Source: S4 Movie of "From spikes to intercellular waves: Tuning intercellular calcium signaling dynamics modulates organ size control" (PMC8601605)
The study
The authors combine computer modelling with live imaging of wing imaginal discs from third-instar Drosophila larvae, to ask how calcium signalling in single cells relates to patterns across the tissue and to organ growth.

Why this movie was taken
It is one of a set of reference recordings of calcium activity in discs, here dissected and cultured ex vivo. The genotype is nub-Gal4>UAS-GCaMP6f, which expresses the calcium sensor GCaMP6f (grey, brighter when cytosolic calcium rises) in the wing disc pouch. The methods suggest medium with 40% fly extract, a mixture of agonists, but the caption does not give the dose. Single panel, spinning-disc confocal, 20x. The methods give three z-planes 10 µm apart, one time point every 10 s for one hour, which fits the 361 frames. The printed clock reads 00:00 in both the first and last frames, probably because it restarts at one hour. Scale bar 100 µm.

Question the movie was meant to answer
How does calcium in the pouch vary in space and time under this culture condition?

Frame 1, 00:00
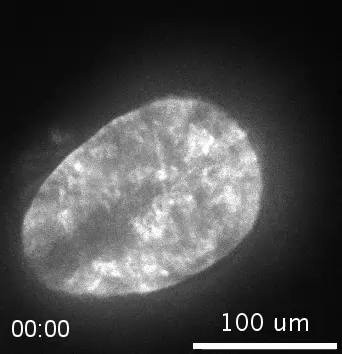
The wing disc pouch is a tightly packed sheet of columnar epithelial cells that will form the wing blade. Nub-Gal4 drives GCaMP6f there, so the sharply bounded oval, roughly 170 µm long, is the reporting tissue, and the dark surround need not be calcium-silent. From other work, ligands in fly extract probably activate receptors coupled to Gαq and phospholipase C. The IP3 this produces opens IP3 receptors on the ER, releasing calcium into the cytosol, and SERCA pumps it back. Gap junctions built from innexins, notably Inx2, let IP3 and calcium pass between neighbours, so one cell's release can recruit others. Depending on how strongly cells are stimulated, discs show isolated spikes, short multicellular transients, travelling waves or tissue-wide fluttering. The recording asks which of these this culture condition supports.

The pouch already appears active in many places at once. GCaMP6f is high in irregular patches about 15–30 µm across, several cells wide, which suggests that neighbours share signals locally. Dimmer cells lie between them, including a broad quiet area toward one end, and no single wavefront spans the tissue. Uneven sensor levels or tissue depth could contribute to this mosaic; only patches that change over time can be called calcium transients.

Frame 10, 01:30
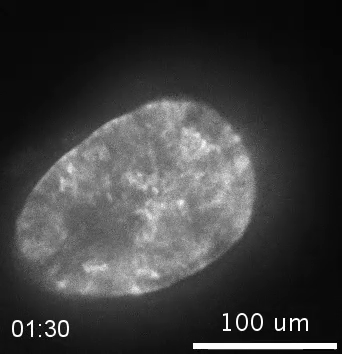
Small groups of pouch cells are raising and clearing calcium on their own schedules, so at least part of the initial mosaic is real signalling. A cluster just below the pouch centre loses about half of its GCaMP6f excess over the quiet cells within 40 s, brightens modestly at 01:00 and fades again, while a few cells just above it flare at 01:10. At the narrower end of the oval, cells dim over the first 40 s, then recover slightly into a faint patch roughly 30 µm across. The broad area between them stays low, and no front crosses it.

Rise and fall over tens of seconds fits IP3-receptor release amplified by calcium itself, then ended by receptor inactivation and SERCA uptake. Gap junctions probably recruit neighbours, but too few reach threshold for the signal to travel far. A patch near the opposite margin stays bright throughout, so sustained calcium, sensor level or depth could explain it. The whole pouch also dims by about 12% in the first minute, which could be lower calcium, bleaching or a focus shift.

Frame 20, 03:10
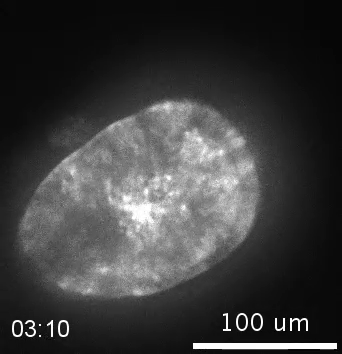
Central pouch cells have moved from scattered small transients to a stronger, shared calcium release. The cluster just below the centre fades by 02:20–02:40, while a loose row of cells above it is modestly active. At 02:50 a compact group about 15–20 µm across flares near one end of that row. By 03:10 high GCaMP6f spans roughly 40 µm, with small bright spots around it, and its brightest part has moved about 10–15 µm toward the previously quieted cluster. This is more than the slight tissue drift.

That spread, roughly 0.5 µm/s, fits IP3 or calcium passing through gap junctions into neighbours ready to release again, although near-synchronous independent firing is possible. The earlier limit on spread was therefore not fixed. The burst still stops at the broad quiet area, whose cells probably lack enough IP3 or are refractory. Cells on that area's far side flare at 01:50 and fade by 02:20, without visibly triggering a wave.

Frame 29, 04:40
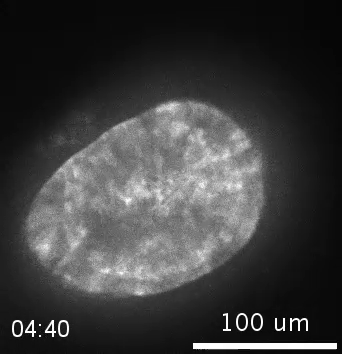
The central burst ends while a second, faster release travels through cells bordering the quiet area. The central cells still show high GCaMP6f at 03:20. By 03:40 the peak has broken into a dimmer, spread-out patch, and by 04:40 only the row above remains modestly active. The cells that fired below it are now dim, which fits SERCA uptake and probable IP3-receptor refractoriness.

At 04:10 a group about 12–15 µm across flares on the narrow-end side of the quiet area, in cells that were dim at 03:10. By 04:20 the brightest cells lie about 15 µm farther along, toward the lower margin, with the first group still partly lit; both have largely faded by 04:40. That is roughly 1.5 µm/s, and this direction probably reflects primed neighbours coupled by gap junctions. A patch at the narrow tip brightens at 04:00, but a trigger link is a guess.

So part of the quiet area can fire and was not permanently unresponsive; its centre stays low.

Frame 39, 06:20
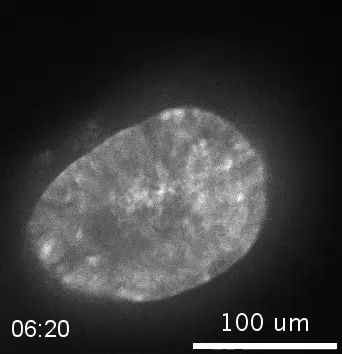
The cells below the central row have recovered enough to fire again. Dim at 04:40, they release calcium together with the row by 05:00, giving a high-GCaMP6f column about 50 µm long and 25 µm wide. This overlaps, at least roughly, the region that burst at 03:10, so recovery there probably takes about two minutes or less, as IP3 receptors regain sensitivity and ER stores refill.

The release does not end evenly. By 05:10 calcium is falling between the row and the lower cells; by 05:30 the lower activity is weaker and lies 10–20 µm toward the broad end. That fits a short wave leaving refractory cells behind it, though separately timed firing is possible. Around 05:50–06:00 a second, smaller transient runs obliquely along the row, while the lower cells dim and do not rejoin, probably still refractory.

The quiet area's centre still does not fire, even beside the active column, suggesting low IP3 or weak coupling. Through 06:20 the pouch shows recurrent local transients and no tissue-wide wave.

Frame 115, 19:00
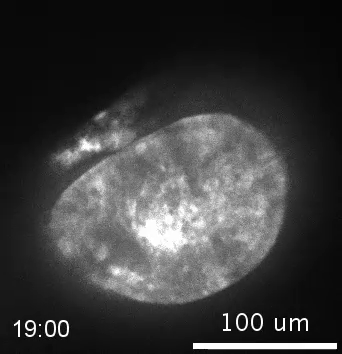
The central pouch cells change from brief local transients to larger releases that are recruited across the centre and last for minutes. A compact group below the row flares at 07:10, and a cluster about 30 µm long beside the quiet area flares at 08:30 and fades within about 30 s. After a low spell, a band of cells on the broad-end side fires at 11:40, and its front crosses the centre to the edge of the quiet area by 12:50. At roughly 0.7 µm/s, this ordered spread fits IP3 or calcium relayed through gap junctions into recovered neighbours. It leaves high GCaMP6f over about 60 by 35 µm.

The domain stays patchily raised until about 16:00, far longer than the earlier transients, so cells probably keep refiring while IP3 stays high. It is near rest from 16:20 to about 18:00. Groups on opposite sides of the centre then restart at 18:10–18:30 and converge by 18:50. The burst at 19:00 fills about 50 by 35 µm, so recruitment need not follow the same path each time.

Both bursts stop at the dark core of the quiet area, supporting low IP3 or weak coupling there. Cells beyond it, near the lower margin, fire during both bursts but also between them, so any link is weak.

A strip outside the pouch margin, probably folded nub-expressing hinge, shows shifting active patches from about 09:30 and is prominent by 14:20. It probably has its own calcium transients, though it may also be moving into focus.

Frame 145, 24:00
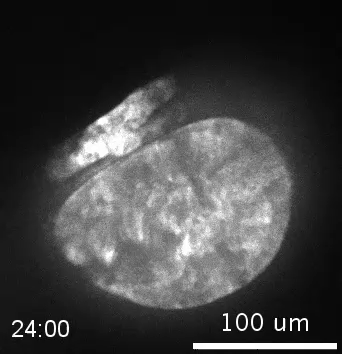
The central pouch cells wind down from their shared release, while the cells of the outer strip switch from patchy to strip-wide calcium elevation. In the pouch, the domain active at 19:00 breaks into smaller groups by 19:50–20:40, partly refires at 21:00, and is near rest by 22:20–23:10. As after the previous burst, activity ends raggedly over minutes, fitting cells that refire asynchronously as IP3 falls. By 24:00 groups in the centre and beside the quiet area have restarted; the quiet area's core stays comparatively low.

Strip cells lose most of their GCaMP6f signal by 19:50 and mostly keep only a patch near the pouch until 22:30. By 22:50 they are active along much of the strip, and high signal covers roughly 70 µm through 24:00, strongest at about 23:30. Much of the strip was already visible while dim, so a focus shift alone is unlikely. Neighbours probably recruit one another through gap junctions, though simultaneous stimulation is possible.

Mean pouch signal also rises by about 15% between 22:30 and 24:00, including cells at the distant broad end. The two regions therefore need not be independent; a stimulus acting on both is possible, and nothing here shows one driving the other.

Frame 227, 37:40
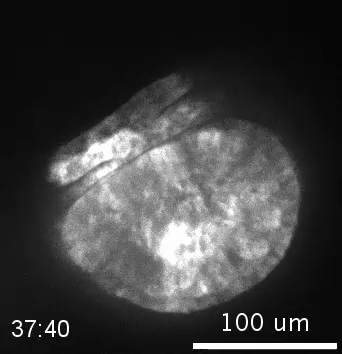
The pouch cells complete a shared release, fall to a pouch-wide low, and then launch a larger wave that enters the quiet area. Central cells are highly active from 24:10 to about 26:00. By 28:00–28:30 GCaMP6f is low through the centre and much of the pouch, so part of the intermediate signal seen until now was probably raised calcium rather than sensor level.

Cells at the lower margin restart at 28:50, followed at 29:30 by a group on the narrow-end side of the centre. By 30:20 high calcium fills about 60 by 50 µm. Fronts reach the broad end near 30:50 and the strip-side margin near 31:20, at roughly 0.9 and 0.55 µm/s, which fits gap-junction relay into recovered cells. The quiet area fires too, from its far side at 29:50 and throughout at 30:00–30:20, then is low again by 31:10. Its cells therefore carry working sensor and can release calcium, so it is not a fixed barrier; a higher threshold or lower IP3 could still make it fire less often.

A central crescent briefly refires at 34:30. Lower-margin cells activate at 36:00, and activity moves inward at about 0.5 µm/s to the central burst at 37:40, when the quiet area stays mostly low. Releases near 25:00, 30:40 and 37:40 suggest sustained stimulation paced by local recovery. Cells beside the strip dip at 29:00–30:30 and again at 35:20–36:00, then refire.

Strip cells start at 30:10, after the pouch wave, and are broadly active by 35:40, before the next burst. That mixed order gives no clear driver.

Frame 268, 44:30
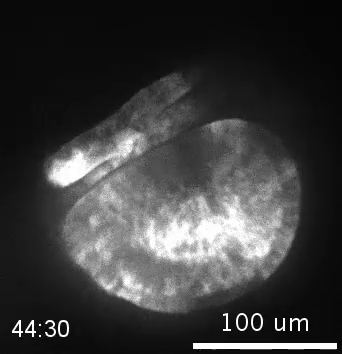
The central pouch cells complete another cycle, and the next release recruits more of the pouch. After 37:40, high GCaMP6f moves from the centre toward the broad end, which peaks near 39:40, at roughly 0.8 µm/s. Signal then falls across most of the pouch to a low at about 42:40, so recovery now involves most regions together.

From 42:50 to 43:20, cells toward the lower margin and on the far side of the quiet area activate. Central cells follow by 43:40, and the release reaches the broad end by about 44:10. By 44:30 a bright band about 90 µm long and 35–40 µm wide crosses the centre. The lower-margin start repeats 36:00, making gap-junction recruitment more plausible, but the final spread exceeds 2 µm/s. Many cells were therefore probably already near threshold, or fired separately.

The quiet area rises as well: about half its core is clearly active at 43:40, and it remains above its previous low at 44:30, though dimmer than the centre. It limits the strength of the response rather than excluding it.

Beside the strip, pouch cells fall low in a patch at 41:00 that widens by 43:20 and persists at 44:30, outlasting the earlier dip. They are probably still refractory or short of IP3, though local focus could contribute.

Strip cells also decline and restart. A middle group is active at 43:20, then a separate group near one tip ignites at 43:40 and dominates by 44:30, again overlapping the pouch burst without showing a causal link.

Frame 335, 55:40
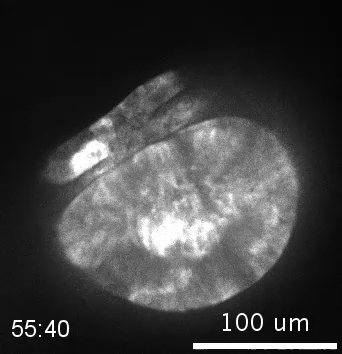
The pouch cells now pass calcium release across the tissue in slow travelling waves, and the cells beside the strip prove to be part of this cycle. At 45:00 those long-dim cells fire within about 20 s and stay raised through 46:00, so their dip was a low phase rather than only focus. The pouch then fades, with the centre low at 47:30.

Central cells restart from about 48:10, with a lower-margin group at 48:30–49:20. High GCaMP6f moves from the centre at 49:20 about 50 µm toward the broad end by 51:30, at roughly 0.4 µm/s, while the quiet area partly activates and the strip-side cells fall low again. From other discs cultured with fly extract, wavefronts travel at about 0.4 µm/s and need Inx2 (PMC4980486), so relay of IP3 or calcium through gap junctions is a good candidate here.

At 52:30 a wedge of cells about 20 µm wide fires on the strip-side margin. Its neighbours join by 53:20, and activity extends about 45 µm inward by 53:30, then stalls for nearly a minute. Central cells fire at 54:20–54:50, beginning beside broad-end cells that had stayed active, and grow into a burst about 55–60 µm wide by 55:40. Either neighbouring group could have recruited them, so the starting site is not fixed.

Strip cells peak and decline over 50:10–53:20. Their late activity lies beside the wedge, but a trigger is only a guess.

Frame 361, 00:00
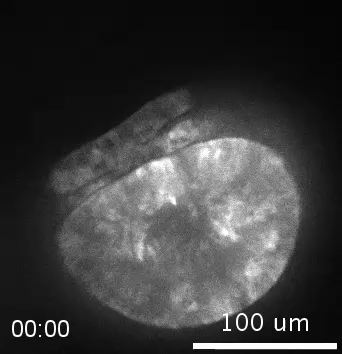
The pouch cells repeat their travelling cycle, and the recording ends, at about 60 min, with the next wave already under way. The central burst peaks at 56:10–56:20, with about half of the quiet area's core active too. High calcium then moves about 30 µm toward the broad end by 57:50, more than the tissue drift, as it did after 49:20. Cells beside the strip fall low from 57:10 and the centre is dark by 58:30, probably as SERCA uptake outpaces release and IP3 receptors stay refractory.

Broad-end margin cells brighten at 58:50, and at 59:20 cells on the strip-side margin refire, about seven minutes after the wedge at 52:30. Their release reaches roughly 35 µm inward by the end, at about 0.5 µm/s, toward still-dim centre cells. This repeated site and speed strengthens gap-junction relay paced by local recovery.

Strip cells are broadly active at 56:20–57:10, and a fading patch lies near the wedge at 58:30. By 59:00 most of the strip is dim, so a trigger remains possible but unproven.

Across the hour, local transients gave way first to recruited central releases and then to six-to-seven-minute multicellular waves over more of the pouch, with no synchronous whole-pouch release.

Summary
The pouch epithelium works as a sheet of coupled excitable cells. From other work, fly extract is needed for repeated calcium waves in cultured discs (PMC5317010), which depend on IP3 receptors, SERCA and the gap-junction protein Inx2 (PMC4980486); its agonists probably act through Gαq–PLC. In the first ten minutes GCaMP6f reports mostly local transients lasting tens of seconds, with short spreads at 03:10, 04:10–04:20, 05:00 and 08:30. From 11:40, recruitment becomes larger: a front crosses the centre at about 0.7 µm/s and leaves a release about 60 µm long. Central releases then recur near 12:40, 19:00, 25:00, 30:40, 38:00, 44:40, 49:40 and 56:10, on average every 6.2 min. From about 27 min the margins, the broad end and the cells beside the strip also alternate between low and raised calcium. Later fronts mostly travel at 0.4–0.9 µm/s, although the spread at 43:40–44:10 exceeds 2 µm/s, and another wave is under way at the end. Recovery of IP3 receptors and stores probably sets this rhythm.

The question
The movie answers this partly. Under this culture condition, calcium in the pouch is persistent but uneven: local transients early (00:00–10:00), recruited central releases next (11:40–26:00), and then recurrent waves over more of the pouch (29:30 to the end), after a first pouch-wide low at 28:00. Sites of first activity vary, including the broad-end side (11:40), lower margin (28:50, 36:00, 42:50) and strip side (52:30, 59:20). I saw no synchronous whole-pouch release. The study's ex vivo wave example is more coherent, with most of the pouch rising and falling in each cycle, while its disc in low-20E Grace's medium has no such cycle. Without the agonist dose, a matched control or replicates, the movie cannot show whether the change reflects stimulation, time in culture or this disc. Drift, depth and uneven sensor levels also limit comparison between regions, and nothing here tests organ growth.

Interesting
1. The pouch cells become more coordinated during the hour. Receptor drive, coupling or store loading could be changing, or culture stress could contribute. In other discs a lag precedes oscillation, perhaps while neighbours come into step (PMC5317010). I am fairly sure of the shift in this disc, but not its cause. Replicate discs, a dose series, and Inx2 or IP3-receptor knockdown would test it.

2. The cells between the centre and the narrow end respond selectively. Bursts stop there at 03:10, 19:00 and 37:40, yet the area fires throughout at 30:00–30:20 and partly at 43:40, 51:20 and 56:10. It is therefore not a fixed barrier or simply missing sensor. A higher release threshold, lower IP3 or weaker coupling could explain it. I am sure it can fire, but unsure what limits it. Photobleach recovery of a gap-junction dye, a co-expressed reference fluorophore and local IP3 uncaging would separate these.

3. The outer strip, probably folded hinge, cycles too, but neither region leads consistently: it starts after the pouch wave at 30:10, is active before the burst at 37:40, and its late activity lies beside the pouch cells that fire at 52:30. In other discs the hinge did not start waves and folds stopped them passing (PMC5317010), so a shared stimulus is at least as likely as a trigger. I am sure the strip fires, but a trigger is a guess. Laser severing or hinge-specific IP3-receptor knockdown would test it.

